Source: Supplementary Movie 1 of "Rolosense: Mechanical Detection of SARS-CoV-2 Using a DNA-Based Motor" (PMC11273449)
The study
The authors build a cell-free assay from microbeads coated with DNA "legs" and virus-binding aptamers, placed on a gold chip carrying complementary RNA and the same aptamers. The enzyme RNaseH, which cuts RNA paired with DNA, is added as the intended driver of the beads. They ask whether virus particles can be sensed from bead displacement alone.

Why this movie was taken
It is the no-virus condition of a two-virus test in one pot. Two bead types are mixed: 5 µm silica with influenza A aptamer and 6 µm polystyrene with SARS-CoV-2 aptamer, told apart by size and bright-field contrast. The chip carries 25% of each aptamer. Single bright-field panel, 20× objective, one frame per 5 s; the printed clock runs 00:00 to 30:00 (min:s). Coloured marks and lines are particle-tracking overlays, not fluorescence; their colour code is not stated. The white bar at lower right is presumably a scale bar, length not given.

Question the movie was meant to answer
How do the positions of the two bead types behave over 30 min with RNaseH and no virus?

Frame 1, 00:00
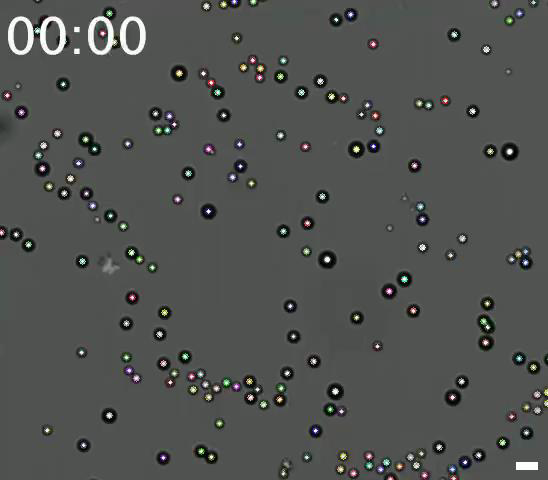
Each bead here is a synthetic, cell-free motor. DNA legs on the bead pair with RNA on the gold chip, and each duplex acts as a tether. RNaseH cuts only the RNA strand of a duplex, so the leg is freed while the fuel beneath it is destroyed. In related DNA motors, thermal motion then lets free legs find uncut RNA nearby, and the bead rolls away from its depleted track, a burnt-bridge ratchet. Bead and chip also carry matching aptamers, so a virus particle gripped by both could add tethers that the enzyme cannot cut and stall the motor. With no virus here, the run tests whether both bead types can move freely, which sets the baseline for reading a stall as detection.

At 00:00 the beads lie settled on the chip, singly, in short chains and in loose clusters. The larger, heavily dark-ringed beads are probably the 6 µm polystyrene SARS-CoV-2 type, and the smaller, fainter ones the 5 µm silica influenza type, since polystyrene refracts light more strongly. The few largest dark beads may be outliers or doublets. Nearly every bead carries a tracking mark but no path yet, so this is the starting map. A single frame cannot show whether legs are paired or RNaseH is already cutting.

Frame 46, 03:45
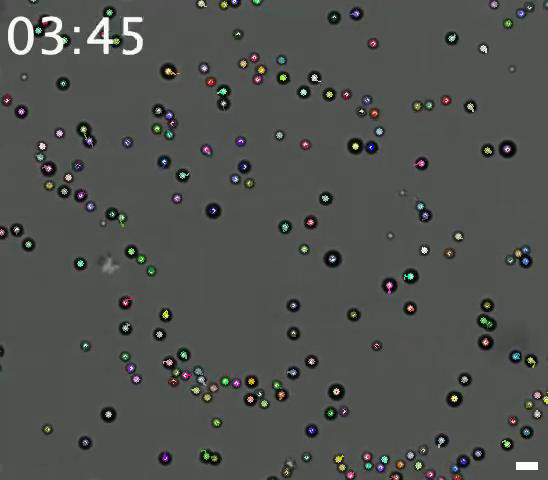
Many beads have begun to travel in their own directions, as expected if RNaseH is cutting the RNA that pins them and each bead is stepping onto intact fuel. Short paths become clear by about 02:00 and keep lengthening, mostly to less than a bead diameter. Neighbours head left, right and up the field, so bulk flow is not carrying them.

One out-of-focus bead shows the contrast: it sweeps in from the left edge well above the chip, slows as it sinks, comes into focus by 02:30 and then barely moves. Leg–RNA pairing has probably caught it, though friction could do the same. Settled beads beneath it did not follow its drift, which fits tethering.

The longest paths belong mainly to dark-ringed, presumably SARS-CoV-2 beads; many smaller ones have hardly shifted. That may reflect slower tether release or simply bead-to-bead variation. Displacements this short, with untracked specks shifting similarly, cannot yet separate enzyme-driven rolling from thermal wandering.

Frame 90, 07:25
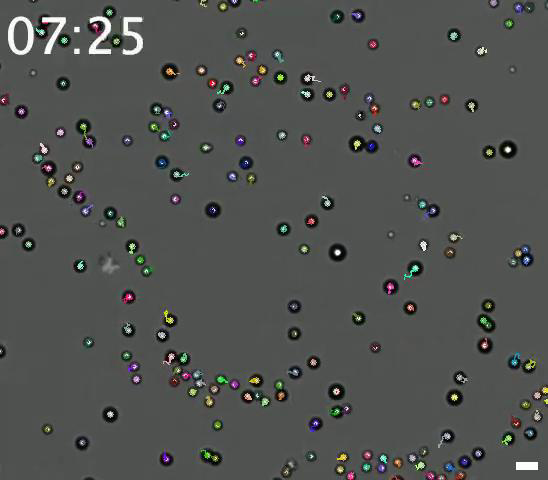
The bead population is splitting into travellers and beads that stay pinned. The travellers still go their own ways. Some hold a heading: one dark-ringed bead in the upper centre keeps moving left, and one right of centre keeps climbing up and right, as expected if each rolls off RNA it has already used up. Others turn, and a dark-ringed bead upper right doubles back. Wandering of loosely held beads could therefore still contribute, since even the longest net trips are only about one and a half bead diameters.

About a quarter of the dark-ringed beads now stay within roughly 0.8 µm throughout the interval, against about a tenth in the first one. An untethered bead this size should diffuse a few micrometres in this time, so they are probably still held by duplexes or stuck nonspecifically. Without virus, aptamer bridging should not explain this.

The small, presumably influenza-type beads have caught up. They lagged at first, but in this interval they typically shift about 1.5 µm against 1.2 µm for dark-ringed beads, which is no clear difference. Their early lag was therefore not a lasting lack of mobility; slower initial release is one guess. Some tracks have restarted or dropped out, including on a large bead near the centre that clearly moved, so path length understates travel.

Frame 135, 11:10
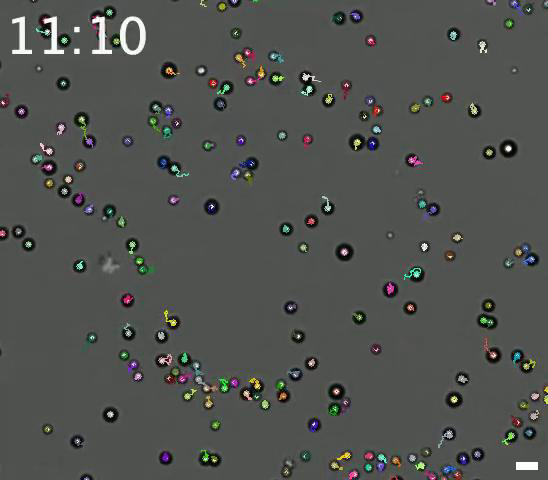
Beads of both presumed types keep shifting by fractions of a diameter, but straight runs are giving way to turns. The dark-ringed bead right of centre, which had been climbing, has curled back into a hook, and the upper-centre bead that was heading left has almost stopped. The steady headings I stressed earlier were therefore temporary. Burnt-bridge rolling can bend where fresh RNA lies to the side, but a loosely tethered, diffusing bead would look similar.

Other beads move gradually: one at lower right works its way downward, and one at upper left separates from the neighbour it touched. Small beads, presumably the influenza type, also creep in several directions. Slow drift without sudden hops suggests several duplexes hold each bead and are exchanged a few at a time.

A minority, including dark-ringed beads near the right edge and lower left, remain fixed. With no virus, such beads are the assay's false-stall background, probably from persistent duplexes or nonspecific sticking.

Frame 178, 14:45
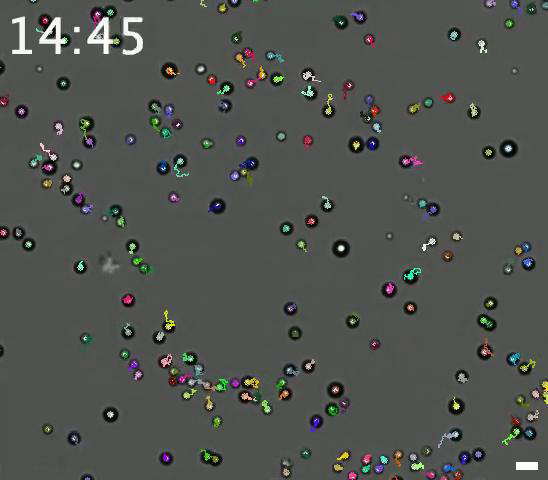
The bead population keeps exchanging pinned and moving states, so my earlier split into travellers and pinned beads was too rigid. A dark-ringed bead left of centre, almost stationary until now, starts creeping right after about 11:45 and has moved roughly half a diameter. Above centre, another moves down most of a diameter. RNaseH has probably cut enough RNA under each to let slow tether exchange begin. A small, presumably influenza-type bead right of centre also steps up and right, so mobility is not confined to the SARS-CoV-2 type.

Direction remains poorly kept. The hooked bead right of centre heads back left over its looped path, and the upper-left bead that had separated from its neighbour partly returns. Used-up RNA should discourage retracing, so these reversals suggest incomplete cutting, fresh fuel alongside the track, or loosely tethered diffusion. The fixed beads near the right edge and lower left still have not released, so this virus-free false-stall background persists.

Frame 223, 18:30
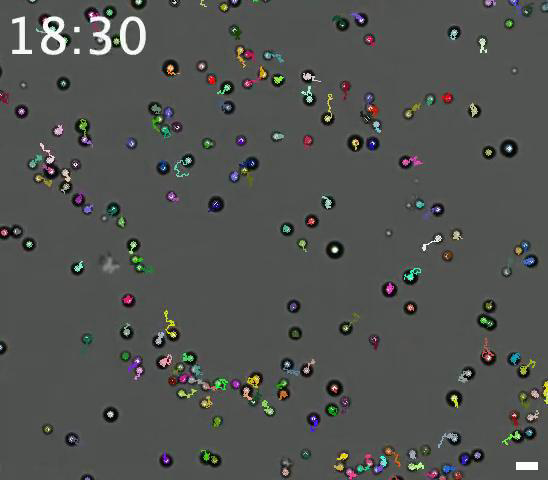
Slow tether exchange continues, and it still carries some beads onto new ground. Left of centre, a dark-ringed bead extends its path into an open arc, curving right without visibly retracing. Cut RNA behind it and fresh RNA to the side would produce that, although one arc could also arise by chance. The small, presumably influenza-type bead right of centre keeps heading up and right, and its net travel now exceeds its own diameter, so that type can also hold a heading.

Others start or resume: a dark-ringed bead below and right of centre moves down and left by over half a diameter, mostly before 16:40, probably after its last strong duplexes were cut. The hooked bead right of centre, by contrast, is now nearly still.

A faint untracked speck at upper left drifts more than a bead diameter past a motionless bead. Its smaller apparent size makes it an imperfect control, but it fits surface attachment restraining that bead. The fixed beads near the right edge and lower left still have not released.

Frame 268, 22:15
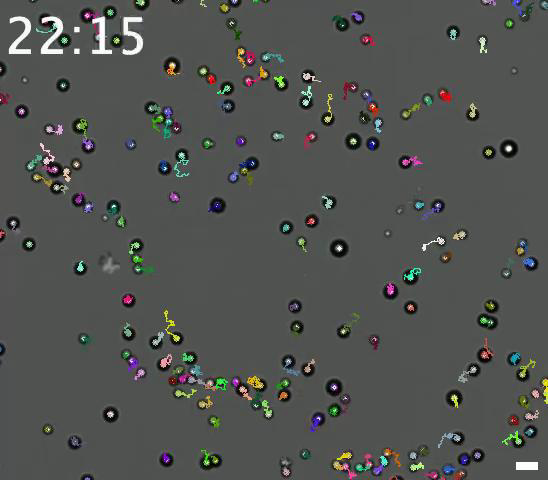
The bead population is now unevenly mobile. Some beads still travel after 22 minutes, so RNA exhaustion or sticking has not shut everything down, but nearly two in five dark-ringed beads, presumably SARS-CoV-2 type, stay within about 0.8 µm through this interval, compared with about a fifth of the small, presumably influenza-type beads. Dark-ringed beads are therefore more often held, by more or stronger duplexes, local loss of usable RNA, or nonspecific sticking; the movie does not say which.

Others start or continue. Near the left edge, a dark-ringed bead with little earlier path creeps upward by most of a diameter while its neighbour slides largely out of view. At upper left, another dark-ringed bead moves gradually left, mainly after 19:45, and a small bead does the same. One touching pair of small beads at lower left also comes apart, so contact has not locked them together.

The arc-tracing bead left of centre turns back leftward and upward, closing part of its loop, which weakens my case for fuel-guided steering. The small bead right of centre also loses its upward heading and bends slightly down. Probably their contacts exchange without lasting directional bias. The hooked bead and the fixed beads near the right edge and lower left stay put, preserving the virus-free false-stall background.

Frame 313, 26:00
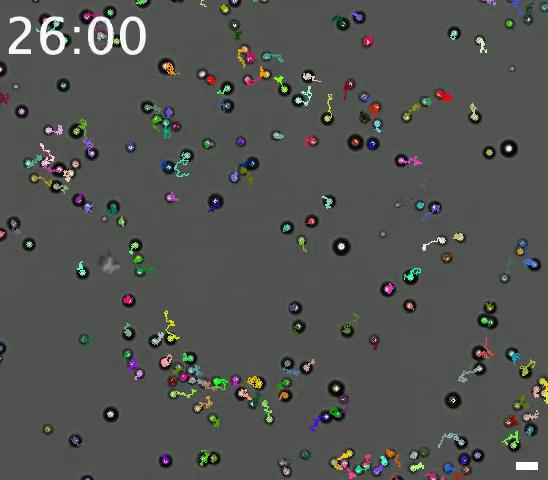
Late in the run individual beads alternate between moving and pausing, and pauses are commoner among the dark-ringed, presumably SARS-CoV-2 beads: close to two in five are stationary in this interval, against about a quarter of the small ones. Bursts broken by immotile dwells, with a sizeable immotile minority, also mark another many-legged burnt-bridge motor, a protease-coated bead on a peptide lawn, whereas the same beads on bare lawn simply diffused [PMC10891099]. That pattern fits multivalent contacts but does not show that RNaseH is acting here.

At upper left, two neighbouring dark-ringed beads shift downward mainly between 23:30 and 24:45, then slow. A spell when few duplexes hold a bead, followed by re-pairing with intact RNA, would produce this, but so would diffusion limited by a few sticky contacts. Because they move together, local drift may contribute, although nearby beads mostly do not follow.

The arc-tracing bead has reversed again, moving right by less than half a diameter, mostly before 24:10. In the lower centre, two separate dark-ringed beads come into contact, probably by chance.

The small, presumably influenza-type bead right of centre has nearly stopped beside its long path. Without virus, such a late pause probably reflects local tethering or sticking, so total displacement is safer evidence than a momentary stall. The hooked and long-fixed beads remain in place.

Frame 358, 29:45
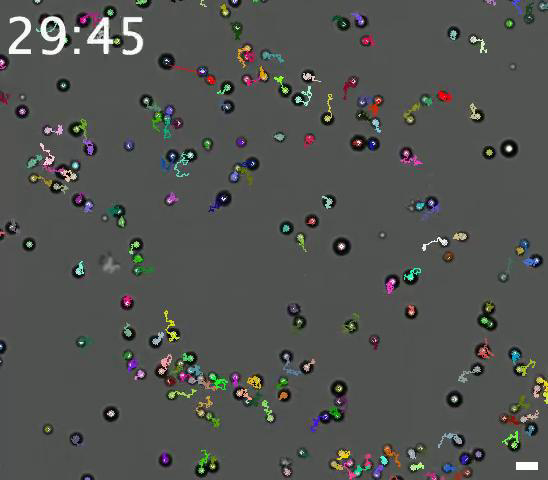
By the end of the run the dark-ringed, presumably SARS-CoV-2 beads have largely divided into held and moving ones: nearly half now stay within about 0.8 µm over the interval, up from about a tenth in the first, while only about a fifth of the small, presumably influenza-type beads do. Most of these held dark-ringed beads had travelled before stopping, so they arrested on the chip rather than never starting. Deeper duplex engagement, local loss of usable RNA or accumulating nonspecific contacts could each cause this.

The rest still move, on their own schedules. The bead that drifted in and settled early on now travels up and right, coming to rest beside the arc-tracing bead, so its long hold was reversible. A dark-ringed bead left of centre moves right by over half a diameter, mostly after 27:50, whereas another, further left, shifts right toward its lower neighbour by about 27:15 and then slows. Neighbours in one shared current should not start and stop separately, so local release and recapture probably set the pace, though sticky, restrained diffusion would look similar.

The long straight line that appears by 27:15 between two upper-left beads is a tracking link error, since neither bead jumps. The small bead right of centre shifts only slightly, and the hooked and long-fixed beads stay put. Attributing the motion to RNaseH would require an enzyme-free control.

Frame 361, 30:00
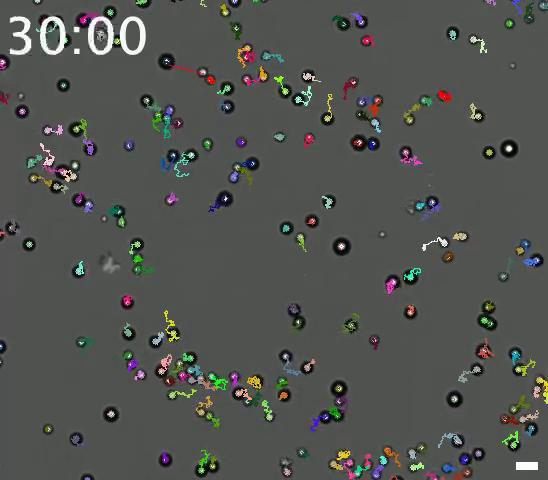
The bead population does not visibly reorganise in these last 15 seconds: beads of both presumed types hold position to within frame-to-frame jitter, and none lifts off or hops. That fits the slow pace of the whole run, in which moving beads took minutes to cover half a diameter. Such slowness probably means several contacts hold each bead and must be released piecemeal, so a pause this short cannot show that RNaseH has stopped or that RNA has run out. Two upper-left beads lose their tracking marks but stay in place, so they have not detached.

The virus-free baseline is a mixed population of wandering and arrested beads, with arrest commoner among the dark-ringed type. Virus sensing would therefore need to compare displacement distributions for each bead type over a matched time, since a single late stall is ordinary here without any virus.

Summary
Each bead is a synthetic burnt-bridge motor. DNA legs pair with RNA on the chip, and RNaseH is intended to cut the paired RNA so that freed legs bind fresh fuel nearby. A virus gripped by both bead and chip aptamers would add tethers the enzyme cannot cut; none is present here.

At 00:00 beads of both presumed types sit on the chip. By 03:45 many are creeping in different directions, dark-ringed beads slightly ahead, and bulk flow does not explain it. Small beads catch up by 07:25. Individual headings are weak: direction carries over slightly from one two-minute step to the next and is lost by about four minutes, giving the hooks and reversals seen from 11:10.

The main change over time is arrest. Dark-ringed beads that stay within about 0.8 µm for a whole 3:45 interval rise from about a tenth at the start to nearly half at the end; small beads rise only from about 15% to 20–30%. Some beads still start late, so arrest is partly reversible.

Taking the small beads as 5 µm, median net travel is about 5 µm for each type, and the farthest beads end about two diameters (roughly 12 µm) away. Minute-to-minute motion is roughly 0.7 µm/min, below the more than 1 µm/min quoted for such motors [PMC11273450]. Such slow, hop-free motion suggests several contacts restrain each bead. Enzyme-driven exchange and restrained diffusion both remain possible.

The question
Without virus, beads of both presumed types move over 30 min, singly and unevenly, to the same final extent: over half of each type end more than about 4 µm from their start, while a minority never leave. Comparing 00:00 with 18:30 and 30:00 shows this best: a small bead right of centre and a dark-ringed bead left of the lower centre both end about two diameters away, whereas dark-ringed beads near the right edge and lower left hardly shift.

The three companion movies, presumably the virus conditions although I could not confirm their labels, show much less motion, with median net travel of about 1 µm and few beads beyond 4 µm. That contrast fits virus-induced stalling, but each holds only a few dozen beads. Bead types here are inferred from contrast, which does separate two clear groups. Nothing here shows that RNaseH drives the motion; an enzyme-free run is needed.

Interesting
First, many dark-ringed beads move and then arrest. One above centre shifts nearly a diameter by 07:25, then stays put to 30:00; the hooked bead stops by 18:30. Dense duplexes, local RNA loss or nonspecific sticking could hold them. The arrest is clear, the cause a guess. A protease-driven burnt-bridge bead also shows bursts, long dwells and an immotile fraction on its substrate but not on bare lawn [PMC10891099], so the pattern may be intrinsic to many-legged motors. Adding fresh RNaseH late should release duplex-held beads but not stuck ones.

Second, some beads never leave their sites while near neighbours move. Either the bead (too many legs) or the chip (patchy RNA or gold) could be responsible. I am confident of the variation, not the source. Fluorescent RNA imaged under each bead, plus re-seeding the same area, would separate them.

Third, several beads re-cross their paths, notably left of centre between 18:30 and 26:00. Complete fuel destruction should discourage this, so cutting may be incomplete or diffusion important. I am moderately sure. Imaging RNA depletion along tracks, and comparing with uncuttable DNA fuel, would test it.

